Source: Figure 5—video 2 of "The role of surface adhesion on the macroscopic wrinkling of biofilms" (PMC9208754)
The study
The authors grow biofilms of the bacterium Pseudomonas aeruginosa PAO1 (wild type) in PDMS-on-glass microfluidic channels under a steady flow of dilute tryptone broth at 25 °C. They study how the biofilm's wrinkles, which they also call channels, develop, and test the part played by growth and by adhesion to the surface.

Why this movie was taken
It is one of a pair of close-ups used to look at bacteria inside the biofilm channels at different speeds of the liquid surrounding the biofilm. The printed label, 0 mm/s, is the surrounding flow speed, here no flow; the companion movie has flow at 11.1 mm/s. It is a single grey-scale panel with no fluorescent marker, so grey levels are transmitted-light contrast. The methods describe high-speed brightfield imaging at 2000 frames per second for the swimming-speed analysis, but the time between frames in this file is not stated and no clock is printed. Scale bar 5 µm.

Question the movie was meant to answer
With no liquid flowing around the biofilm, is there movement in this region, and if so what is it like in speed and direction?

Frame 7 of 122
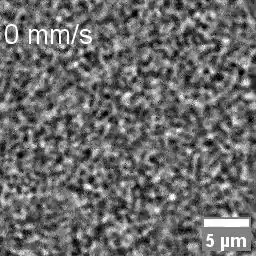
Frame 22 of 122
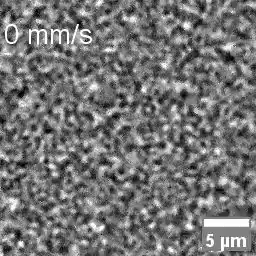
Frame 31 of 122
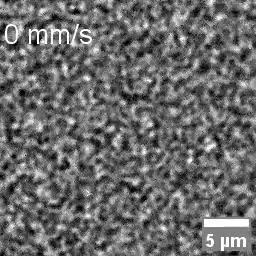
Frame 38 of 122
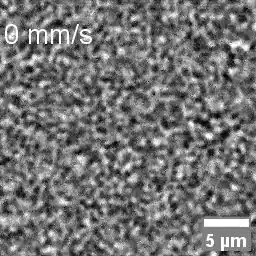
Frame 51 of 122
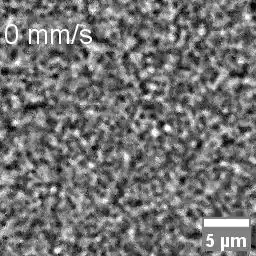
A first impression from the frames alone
Disordered motion continues without outside flow, does not fade, and is not raised by strong outside flow in the companion. Frames: most of the pattern is remade each frame, at a steady pace to the end, with no detectable shared drift. From the earlier comparison, the companion with 11.1 mm/s outside flow keeps its pattern slightly better and also shows no stream. Inference: the channel liquid may be hydraulically sheltered and stirred from within, probably by flagellar swimming, with Brownian jostling not excluded. That could leave a population that moves and exchanges solutes inside a biofilm largely independently of the flow outside. The reading depends on both files having the same frame interval, which is not stated.

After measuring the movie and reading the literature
Bacteria keep swimming inside sheltered biofilm channels
In one movie pair from a Pseudomonas biofilm, the pattern keeps changing in a disordered way with no outside flow and is not swept along under strong flow, matching the source paper's published result that swimming in the channels does not clearly depend on outside flow.

What this movie cannot test comes first. It has no killed or non-flagellated cells, no beads, no printed frame interval and no channel wall in view. The cause of motion and the sheltering from flow therefore rest on the source paper and inference.

What is seen is simple. In the single no-flow movie the grain is largely remade each frame: correlation about 0.2 after one frame and 0.08 after two, with no trend over the clip (p = 0.84). In the single 11.1 mm/s companion the pattern survives slightly better, 0.26, and declines slightly. Neither shows a stream: the averaged correlation peaks at zero shift, while artificial streams of 1 to 20 pixels per frame were recovered. A finer phase estimate hints at a drift of about 0.1 µm per frame or less in most bands, no larger with flow. Driftless simulations scatter by 0.02 to 0.06, so I do not interpret it.

Is it swimming or thermal jostling? A swimmer model fits better in 6 of 6 blocks of each movie, but that test failed its control: 4 of 8 simulated Brownian movies also preferred it. The size of the advantage is more useful. The Brownian-to-swimmer misfit ratio is 2.95 without flow and 1.63 with flow, against at most 1.15 in 8 Brownian simulations, at least 2.18 in 8 swimmer simulations and 1.23 to 3.08 in 16 mixtures. The evidence is good for the no-flow movie and weaker for the companion, where half the field prefers Brownian motion and 16 of 200 bootstraps do.

The source paper supplies the rest. It reports no preferred direction, speeds of 20 to 30 µm/s by timed differential dynamic microscopy, no clear dependence on flow up to 11.1 mm/s, and hence no advection into closed channels. Figure 5b plots this at five flow speeds beside stills of these movies. Figure 5a shows activity largely lost two hours later, so persistence holds only within the clip.

One residue remains: if intervals match, apparent speed is 1.6 times higher without flow (1.37 to 1.82), against about 1.2 in the figure. With one pair, unknown timing, halves of a field differing by 20 to 30% and wide published error bars, timing, position or motile fraction explains it as well. The observation is real, its main reading is already published, and its extension to solute exchange is untested. Interest is low.

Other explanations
1) Mostly thermal jostling, about 8%. For: no killed-cell control; 4 of 8 Brownian simulations passed as swimmers on the win test; right half of companion favours Brownian. Against: whole-movie ratios above all 8 Brownian runs; thermal D near 0.3 µm2/s (general knowledge) would need about 0.7 s per frame in main; the paper's DDM gives 20-30 µm/s.
2) Camera or codec noise, about 2%. For: speckle-like look; codec can carry pattern between frames. Against: decay depends on length over several lags; static and active areas lie side by side in video 1.
3) Outside flow enters the channel but is missed, about 5%. For: flow speed is known only from the label and z is unknown. Against: lag-1 peak at zero shift in the companion, and the small phase drift is no larger than in main.
4) Flow lowers speed or the motile fraction (an addition to the best explanation), about 8%. For: 1.6-fold ratio; the paper's 0-flow mean is highest. Against: one pair, unknown intervals, within-field variation, published error bars near +/-25 µm/s.

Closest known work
PMC9208754 (source, passages opened): same observation and same conclusion, with five flow speeds and timed images. Left as new: only a per-movie speed ratio of 1.6 that depends on unknown timing.
PMC9273218 (passages opened): bacilli swimming in a Staphylococcus aureus host biofilm; swimming inside biofilm is the same; species and tracking method differ.
PMC6470179 (passages opened): motile cells in sessile colonies drive stable streams; here no stream is seen.
PMC10746223 (passages opened): P. aeruginosa dispersion leaves central voids; same species and hollow interiors, but cells leave.
Purevdorj-Gage 2005, cited by the source for cavities filled with motile cells before release, was not opened.

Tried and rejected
Single-exponent fit of decay against length: biased on synthetic data (Brownian 1.36-1.62 instead of 2, swimmers 0.75 instead of 1), so not used as proof. Counting which model fits better: failed its control, 4 of 8 Brownian runs misclassified; misfit ratio used instead. Earlier single simulations: one of three Brownian was a near-tie (win to Brownian only by 0.0494 to 0.0501 reversed in direction for the swimmer model being slightly worse), and a 70%-motile run fitted neither. Per-pair correlation peaks: in main only 47% within 1 px, so averages were used. First speed ratio of 1.7 replaced by the bootstrapped 1.6. Small phase drift: injections of 0.1 and 0.3 µm/frame recovered only roughly on top of the bias, driftless scatter SD 0.02-0.06; not interpreted. In video 1 the bright strips are the static parts and the darker areas move; not pursued.

